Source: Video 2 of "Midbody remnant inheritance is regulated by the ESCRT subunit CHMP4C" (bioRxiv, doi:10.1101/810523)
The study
When animal cells divide, the thin bridge between the daughters (midbody) is cut, and what is left is the midbody remnant (MBR). The authors use light and scanning electron microscopy on polarized canine kidney epithelial cells (MDCK II) to study how the MBR relates to the cell surface and how it is inherited.

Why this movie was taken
It follows one MBR on the apical surface of a live, untreated cell stably expressing GFP-tubulin (white), which strongly labels the MBR core. It is a 3D reconstruction from deconvolved confocal stacks (60x water objective); the methods give one stack per second. The box outlines the imaged volume; coloured arrows give the x, y and z axes. The viewing angle differs between the first and last frames, so changes of view are not cell motion. Red, labelled "Confinement volume", is a computed overlay derived from the MBR's movement. The dashed circle is not explained for this movie. No clock or scale bar is visible in the two frames checked; playback speed and total duration are unknown.

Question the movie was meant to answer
How does the MBR move over time, and what space does it cover?

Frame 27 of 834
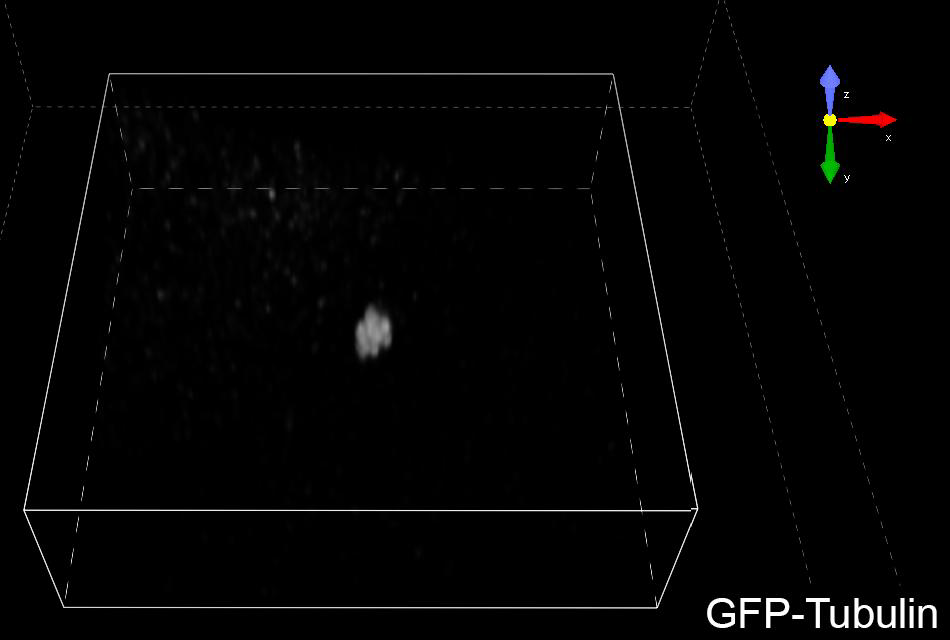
The midbody remnant (MBR) is what a finished division has left on the apical surface of a polarized MDCK II cell. During cytokinesis, antiparallel microtubules from the two half-spindles are bundled by crosslinkers such as PRC1 and the kinesin MKLP1, packing the middle of the intercellular bridge. ESCRT-III then cuts the membrane beside this core. A cut on each side would free the remnant completely, whereas a cut on one side leaves it joined to a daughter through the other arm of the bridge. In epithelia the bridge usually forms apically, which places the remnant among the microvilli.

Here the core stands out as one compact, slightly elongated GFP-tubulin mass, far brighter than anything around it, so its tubulin is still densely packed. The faint specks to one side are probably weak cytoplasmic tubulin or noise; no microtubule array is resolved. Membrane is unlabelled, so any stalk holding the remnant would be invisible unless it contained enough tubulin.

Its movement is therefore the test. A free particle should wander off or be washed away, while a tethered one should keep returning to a limited territory, although adhesion or trapping by microvilli could also confine it. One frame cannot distinguish these.

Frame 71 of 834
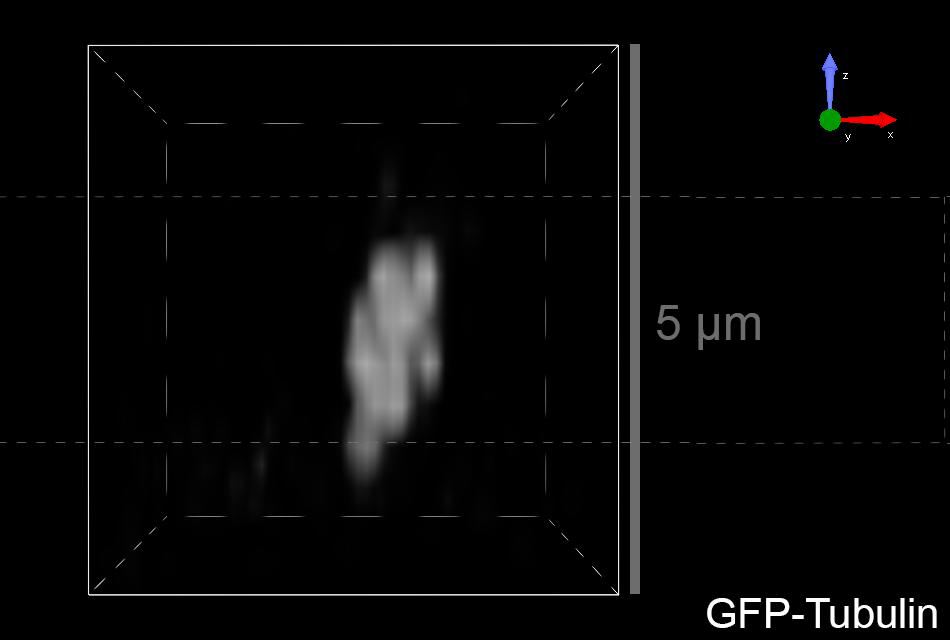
The midbody remnant (MBR) has not visibly moved or changed. Its core keeps the same cluster of lobes while the view swings round to the side, so the apparent lengthening comes from viewpoint and probably reflects a frozen time point.

The side view adds the remnant's relation to its cell. Against the 5 µm bar, and allowing for the bar lying nearer the viewer, the core is roughly 1 µm wide and about 2.6 µm tall, though confocal blur along z exaggerates the height and probably explains the faint streak above it. Most of the core stands above the weak tubulin specks, which lie low in the volume. That layering favours cytoplasmic tubulin over the noise I also allowed earlier, since noise should be spread throughout, and it fits a remnant projecting from the apical surface.

The core leans, and its narrower lower end reaches toward the specks. A membrane stalk could attach there, but this could equally be a tilted core resting among microvilli; the unlabelled membrane leaves that open.

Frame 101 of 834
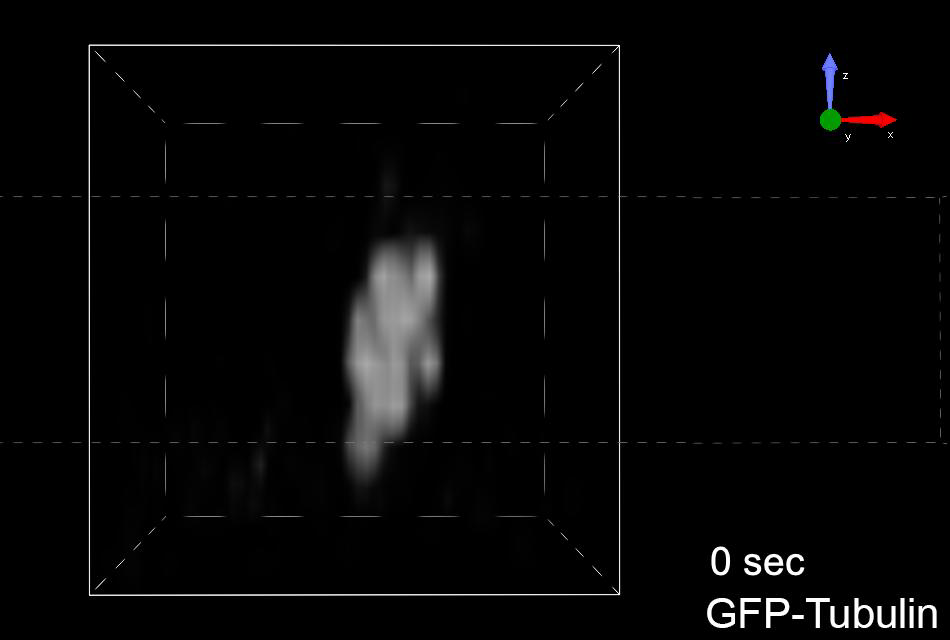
The midbody remnant (MBR) has not changed: its lobes, its lean and even the faint tubulin specks beneath it are identical. A clock now reads 0 sec, which supports the earlier guess that a single time point was being held. This stillness therefore says nothing about whether the remnant is anchored.

What the cell has given us is a starting posture, with the tubulin core upright and tilted and its narrow end toward the specks. With roughly one stack per second, later time points can separate the possibilities. A remnant on a flexible stalk should swing or pivot, its upper end moving farther than its base, and keep coming back. One stuck along its side to microvilli should mostly jitter in place, and a free one should drift without returning. Motion faster than about a second would be blurred or missed.

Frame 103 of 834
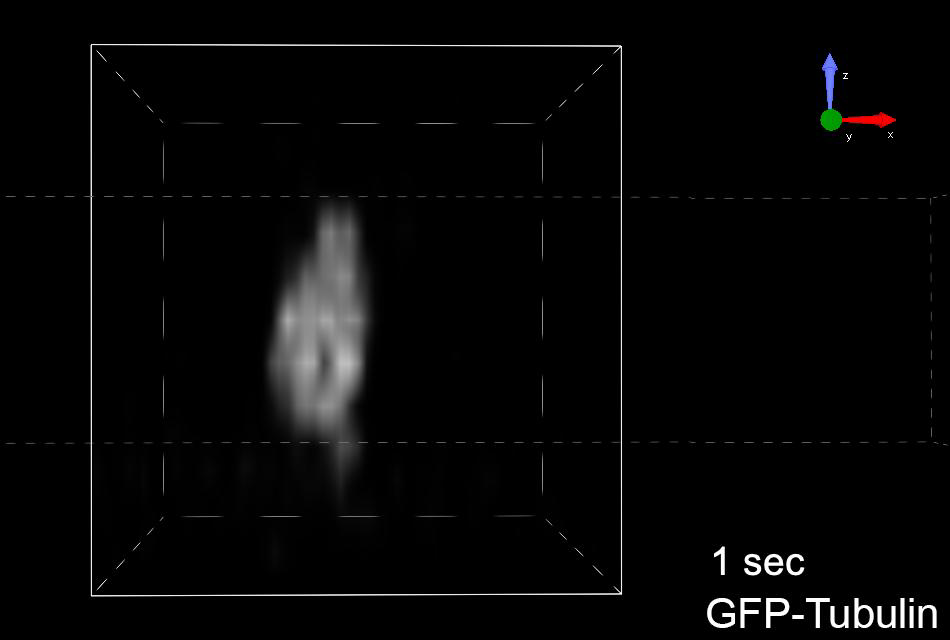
The midbody remnant (MBR) is mobile: in one second most of its core shifts sideways by roughly its own width, about 0.7 µm judging from the earlier scale, while the view barely turns. Its lower tip moves only about a third as far, so the core, which had been leaning, now stands more upright. That is what pivoting about a low attachment would look like, and it argues against a remnant glued firmly along its side. A single step cannot show that it returns, so free drift with rotation remains possible.

Thermal motion could be enough: a free micron-sized particle in water diffuses about this far in a second, so no motor is needed. A fainter, thin tail now reaches toward the low specks. It may be tubulin in a stalk, or blur. The lobes I treated as a stable feature have rearranged, probably because the remnant moves while successive planes are recorded; the new dark gap may have the same cause.

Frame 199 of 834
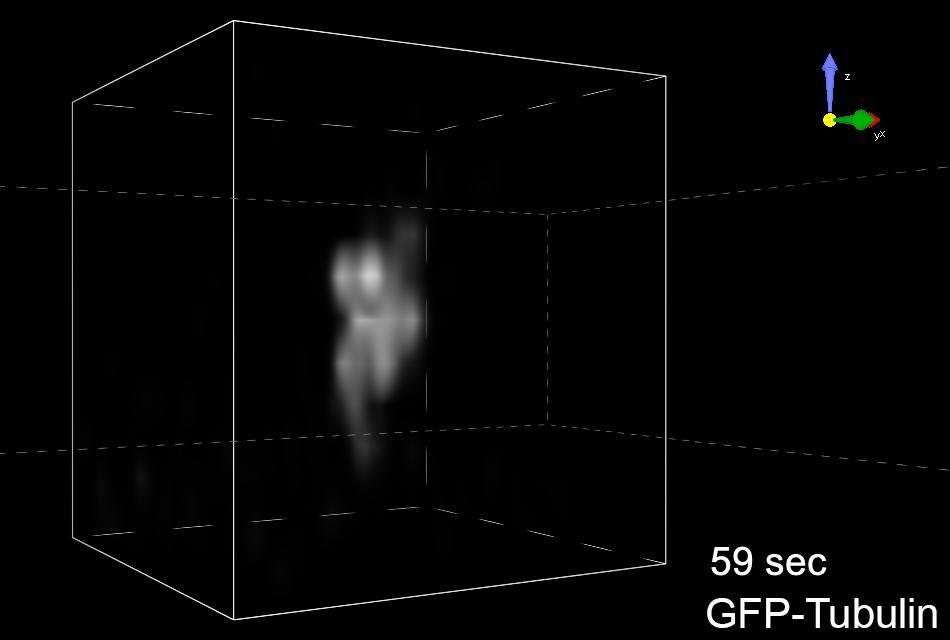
The midbody remnant (MBR) keeps jostling but does not leave: after nearly a minute its core is still in the small imaged volume, at about the same height above the weak tubulin specks. By the earlier diffusion estimate, a free particle this size would typically wander around 10 µm in that time, beyond this roughly 5 µm box, so the free drift I left open now looks unlikely. Something restrains it, whether a membrane stalk or a trap among microvilli.

The thin lower tail favours a stalk. It reappears repeatedly, clearest near 30 seconds, when the core leans away from it, and again at 59 seconds. Simple z blur should not recur as an off-centre extension, so it probably contains tubulin, perhaps from the surviving bridge arm. It nearly vanishes at 49 seconds, so continuity with the cell is unproven.

The turning view prevents measuring the swing, and the changing lobes probably still reflect motion during scanning, not tubulin remodelling.

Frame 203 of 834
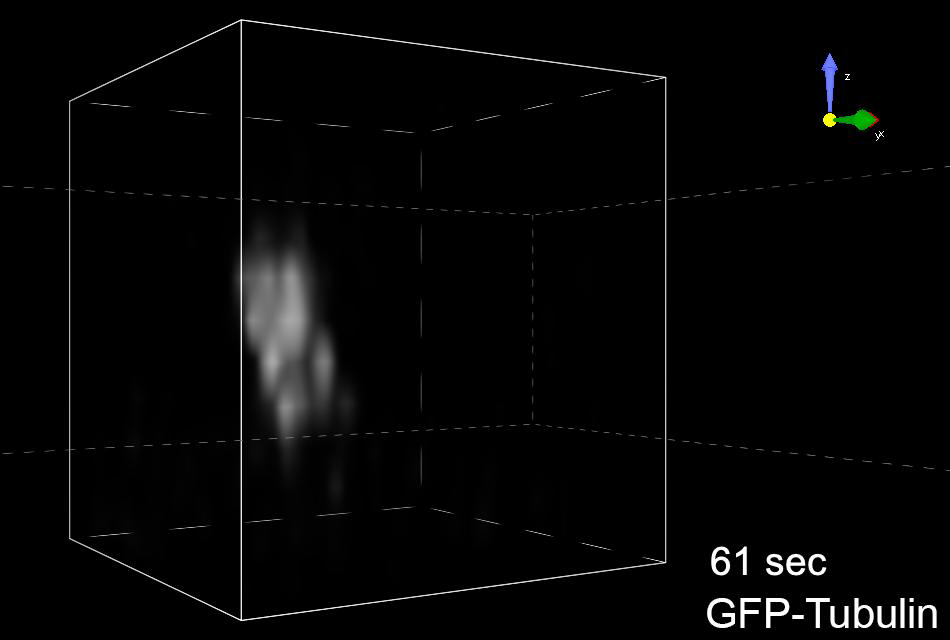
The midbody remnant (MBR) swings over to its opposite side, giving the clearest sign yet of pivoting about a low attachment. The view barely turns here, so the swing I could not measure before can be estimated: within the first second the upper core travels roughly 0.7 µm while the end of the thin tail stays almost where it was, reversing the lean. A particle diffusing freely would usually carry both ends along, although it could also rotate this way by chance, and motion in depth is hidden.

In the next second the upper core shifts only a little farther, but the bright lower part follows it, leaving faint tubulin spots near the tail's former position. The visible tip is therefore probably not the anchor itself. A flexible stalk fixed lower down would allow this, with the spots perhaps marking sparse tubulin along it, but they could be cytoplasmic tubulin. The core's apparent break-up is probably movement during scanning, since microtubule disassembly would not explain the coordinated shift.

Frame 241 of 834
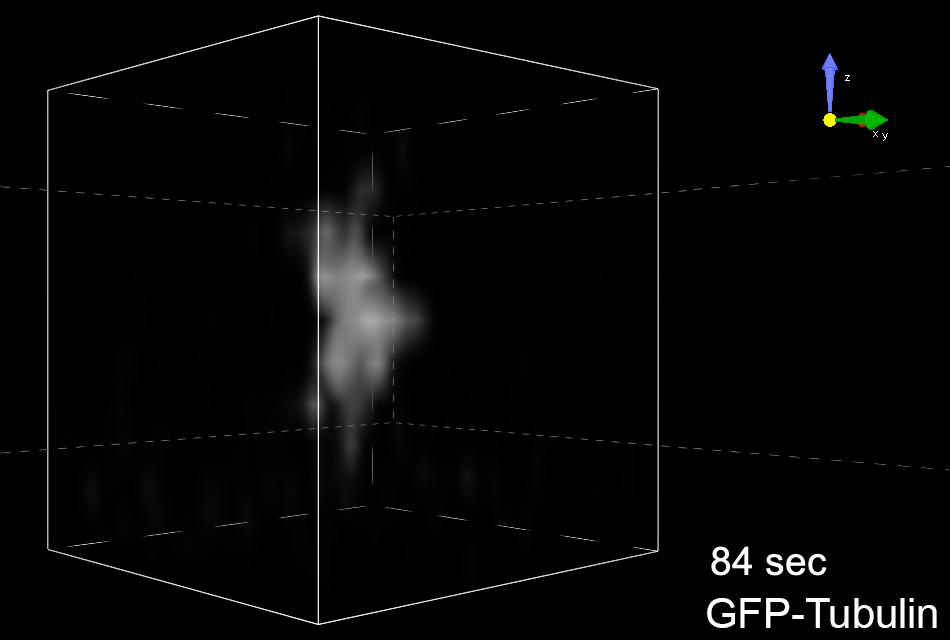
The midbody remnant (MBR) stays on its short leash for another 23 seconds: it keeps jostling at about the same height above the weak tubulin specks and does not escape. This strengthens the case for restraint, but not for a stalk over a microvillar trap.

It also flips its lean and flips back within about five seconds. At 61 seconds the upper core lies to one side of the lower end; by 63 to 64 the top leans the other way and the bright lower end trails from the opposite side; by 66 the first posture has returned. The tail therefore does not keep to one side, as a piece lying along a fixed stalk might be expected to do.

The tubulin core looks ragged at 70 and 72 seconds, compact at 77 and 81, then ragged again at 84, with one level jutting out by perhaps half a micron. A dense microtubule bundle is unlikely to break up and rebuild that quickly. The remnant is more likely lurching between successive planes, as thermal buffeting or moving microvilli could produce. I should therefore soften the pivoting argument, because sideways motion during a scan can itself create a lean, and a detached spot above the core at 65 seconds shows that such pieces need not be stalk.

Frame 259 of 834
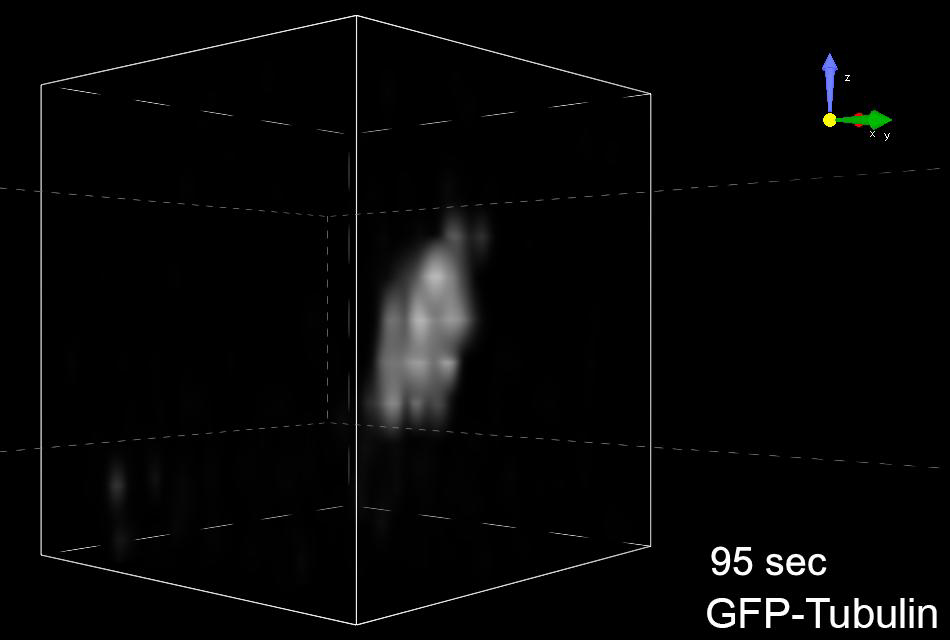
The midbody remnant (MBR) makes two fast excursions, one brief and one that lasts. From 84 to 88 seconds it jostles around one spot. At 89 seconds its core sits about 0.4 µm to one side and looks only half as tall, and by 90 it is back near its old place at full height. Between 91 and 94 seconds it moves the same way again, by about 0.7 µm, passing an intermediate position at 92 to 93, and at 95 it is still there. The view barely turns during these steps, so most of this is real movement. Quiet spells broken by jumps, one of them undone within about a second, fit a restrained particle being buffeted, although a push from moving microvilli is possible too.

At 94 seconds a thin lower piece lags near the core's former position; a second later the lower end has largely followed. This repeats the earlier lag and suits a flexible attachment below, but movement between successive planes could imitate it.

The tubulin bundle could hardly shorten and regrow between 88 and 90 seconds, so scanning during the excursion, or tilting, probably cut down its apparent height. The height I estimated earlier is therefore unreliable.

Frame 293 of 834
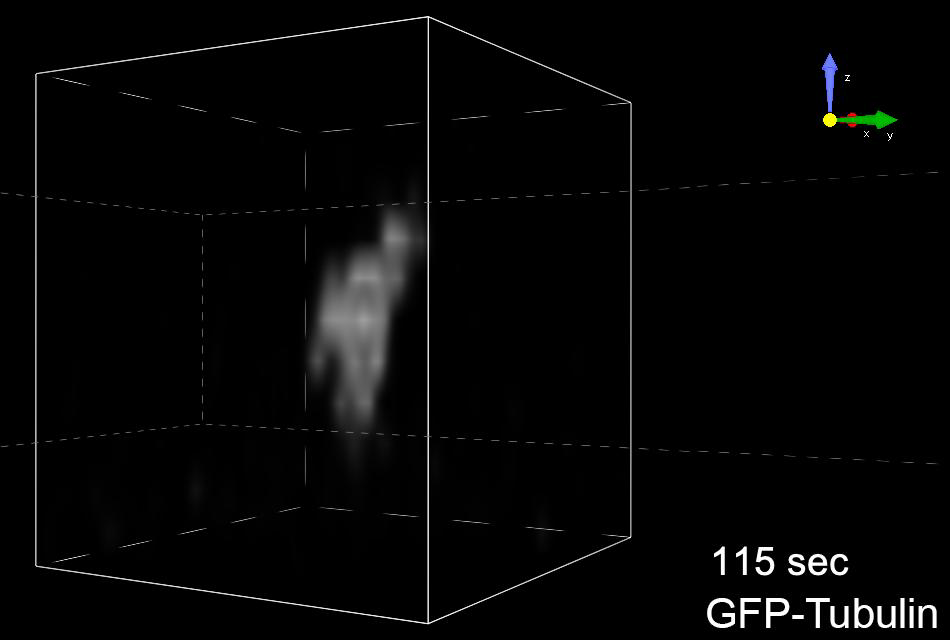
The midbody remnant (MBR) makes its largest jump so far, although this view almost hides it. Between 100 and 101 seconds its core travels about 1.2 µm across the apical surface, but mostly toward or away from the viewer, so it seems to slip sideways by only about 0.3 µm. It then stays displaced for roughly 12 seconds, jostling around the new place, and drifts back toward the middle by 115.

While it is out there its core twice sits 0.3 to 0.4 µm lower and looks shorter, at 103 and 109 seconds, and both times it is higher again within about a second. A body swinging on a short stalk should dip as it swings out, which favours a tether, although a core caught in mid-lurch during the scan could also look short and low.

The thin lower tail returns at 99 and 106 seconds, but fainter pieces also stick out above the core at 99, 108, 112 and 115. An upper piece is unlikely to be the attachment to the cell below, so I gave the recurring tail too much weight as evidence for a stalk. The two ends could be remains of the bridge arms, one severed and one perhaps still joined, but movement between successive planes could produce both.

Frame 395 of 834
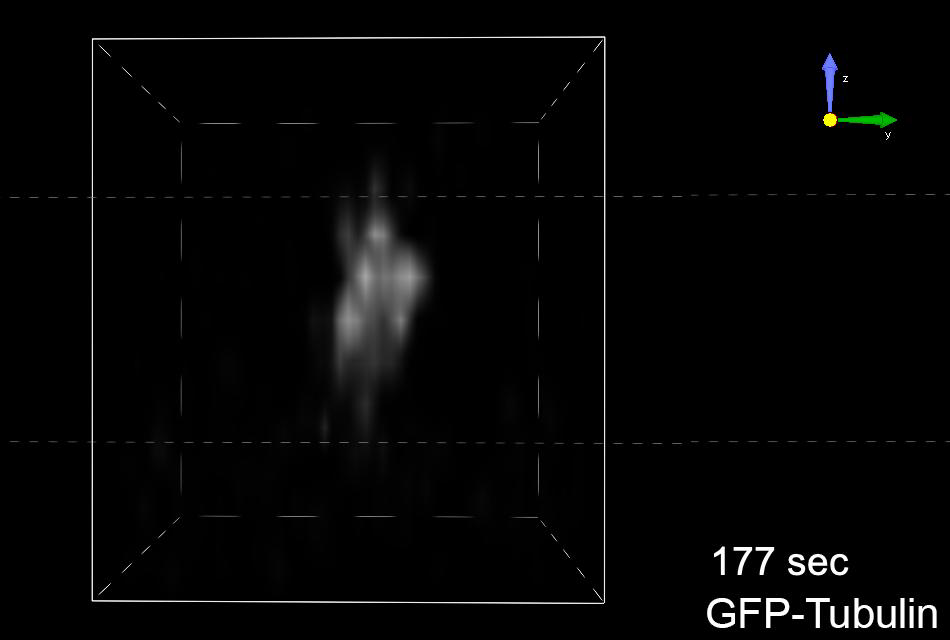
The midbody remnant (MBR) crosses its whole range during this minute and comes back, so it is held but not stuck. It jumps about 0.8 µm at 118 to 119 seconds to one flank and stays mainly there until about 134, apart from one dash inward and back near 130. By 145 to 148 it has crossed roughly 1.6 µm to the other side, and from 150 to 177 it jostles nearer the middle, with steps of up to about 0.6 µm.

Its spread has stopped growing. Since 89 seconds its typical displacement is about 0.4 µm after one second and about 1 µm after 18, but still only about 1.1 µm after 48, whereas a free particle's keeps rising with the square root of time. Its main height varies by about one optical plane. This lasting plateau means restraint. It does not identify the restraint: in other epithelial cells microvilli grow within minutes (PMC13200699), so a bed of them could persist this long.

The core leans with a lower tail at 125 seconds, looks compact at 136 and ragged at 147, 156 and 177. At 166 it has pieces at both ends, so neither stands out as the attachment. The recurring dense core suggests an intact tubulin bundle, with the ragged shapes probably made by movement during scanning.

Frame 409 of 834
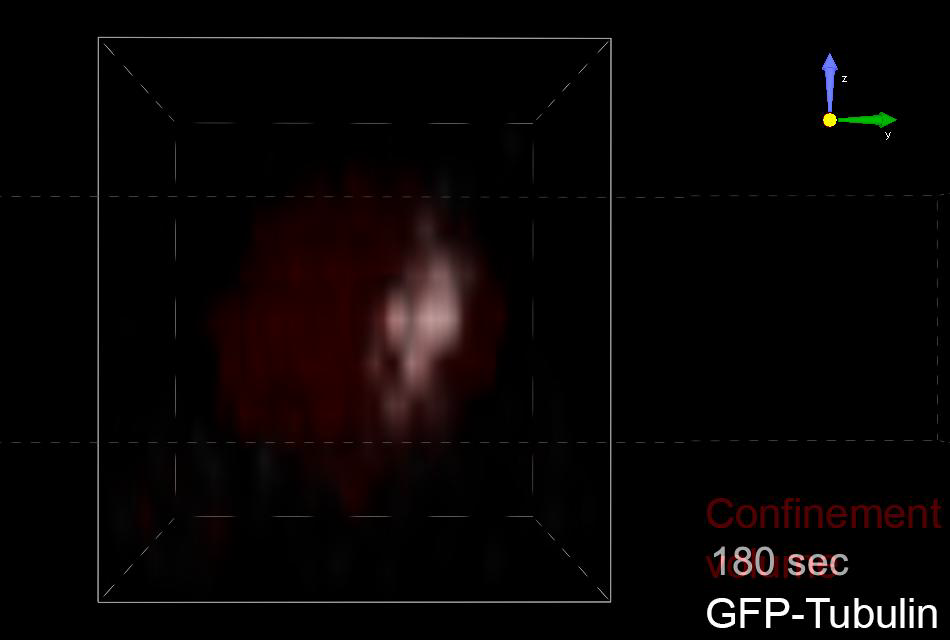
The midbody remnant (MBR) makes one more fast excursion: between 178 and 180 seconds its core shifts sideways by about 0.7 µm, keeping nearly the same height. It is then shown frozen at 180 seconds while the confinement volume fades in, so its later stillness is not biological.

That volume gathers three minutes of movement into a rounded territory roughly 3 to 3.5 µm wide. Some of this is the remnant's own width and blur, so its centre probably ranges only about 2 µm, whereas my earlier diffusion estimate predicts over 15 µm for a free particle. The territory extends beyond the core's present position, so this excursion is not its farthest.

The territory narrows to a point below, near its middle. A remnant swinging on a low stalk could produce that, but so could an occasional faint tail. Small patches of the overlay also coincide with the tubulin specks, so the map probably includes background, and the point is only suggestive of an anchor.

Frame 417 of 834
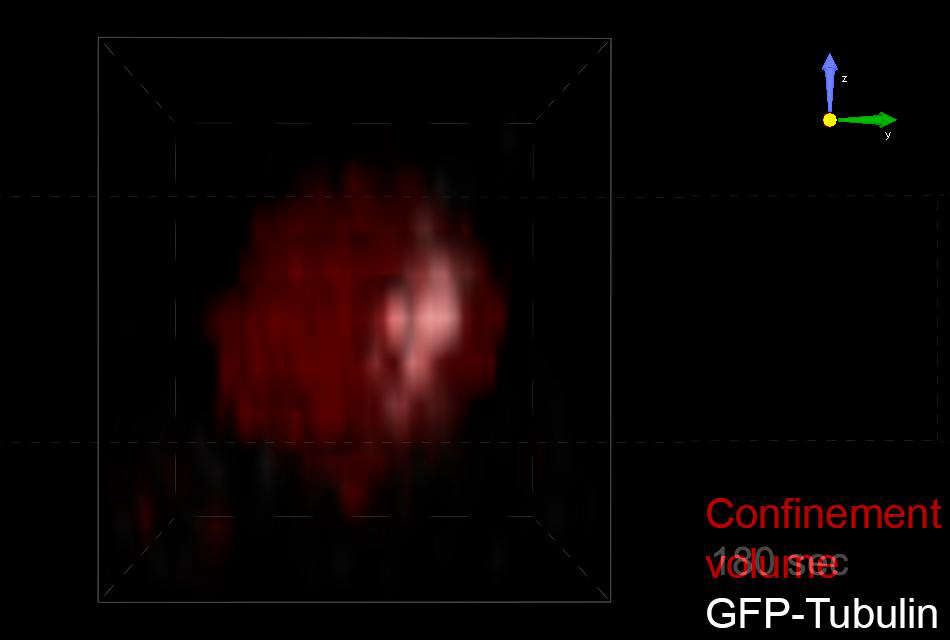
The midbody remnant (MBR) has not moved: its core is identical and the clock remains at 180 seconds. The confinement volume only becomes easier to see as it fades in, so its strengthening is not the remnant exploring more space.

The clearer outline does show how unevenly the remnant is restrained. The territory is about three to four times as wide as the present core, but apart from the lower point it is only slightly taller. The remnant has therefore swept mainly sideways, probably several times farther than it moved up and down, though z blur may hide small vertical shifts. The rounded top suits a core swinging at a nearly fixed distance from a low attachment, since it would dip slightly at each side. The lower edge is fairly flat beside the central point, however, which a layer of microvilli supporting the remnant could also produce. The shape favours a flexible tether without proving one, and the faint point remains weak evidence for its anchor.

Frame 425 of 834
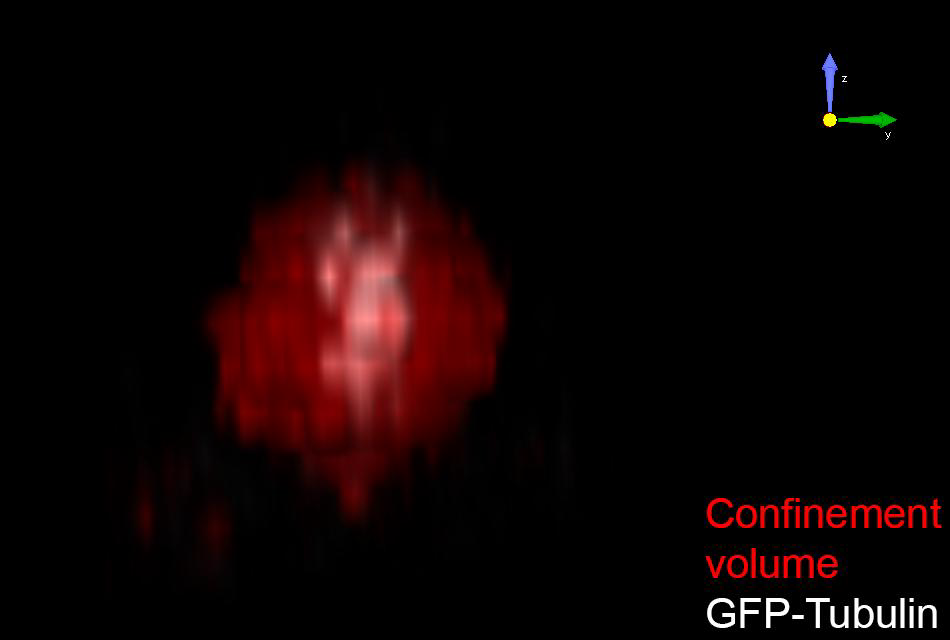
The midbody remnant (MBR) appears back where it was about two seconds earlier, so this is not a new excursion. The clock has gone, but the core has the same position, two upper horns and side pieces that it showed at 178 seconds, just before its last jump. The recording is therefore running backward inside the finished confinement volume, and the true movement was outward, from here to the 180-second position.

Seen this way, the core lay near the middle of the territory and almost above the lower point, then moved about 0.6 to 0.7 µm toward one side. A tethered remnant could stand over its anchor like this, but microvilli could hold it there too, and any offset in depth is hidden. Its brightest level keeps nearly the same height, while the core as a whole sits only about 0.15 µm higher here. A core swinging that far on a stalk about 2 µm long should dip by 0.1 to 0.2 µm, so the two positions agree with such a swing, but one pair this close to the limit of z blur cannot establish it.

Pieces jut from one side at two levels, with two thin ones above, again probably lurching between planes rather than tubulin fragmenting.

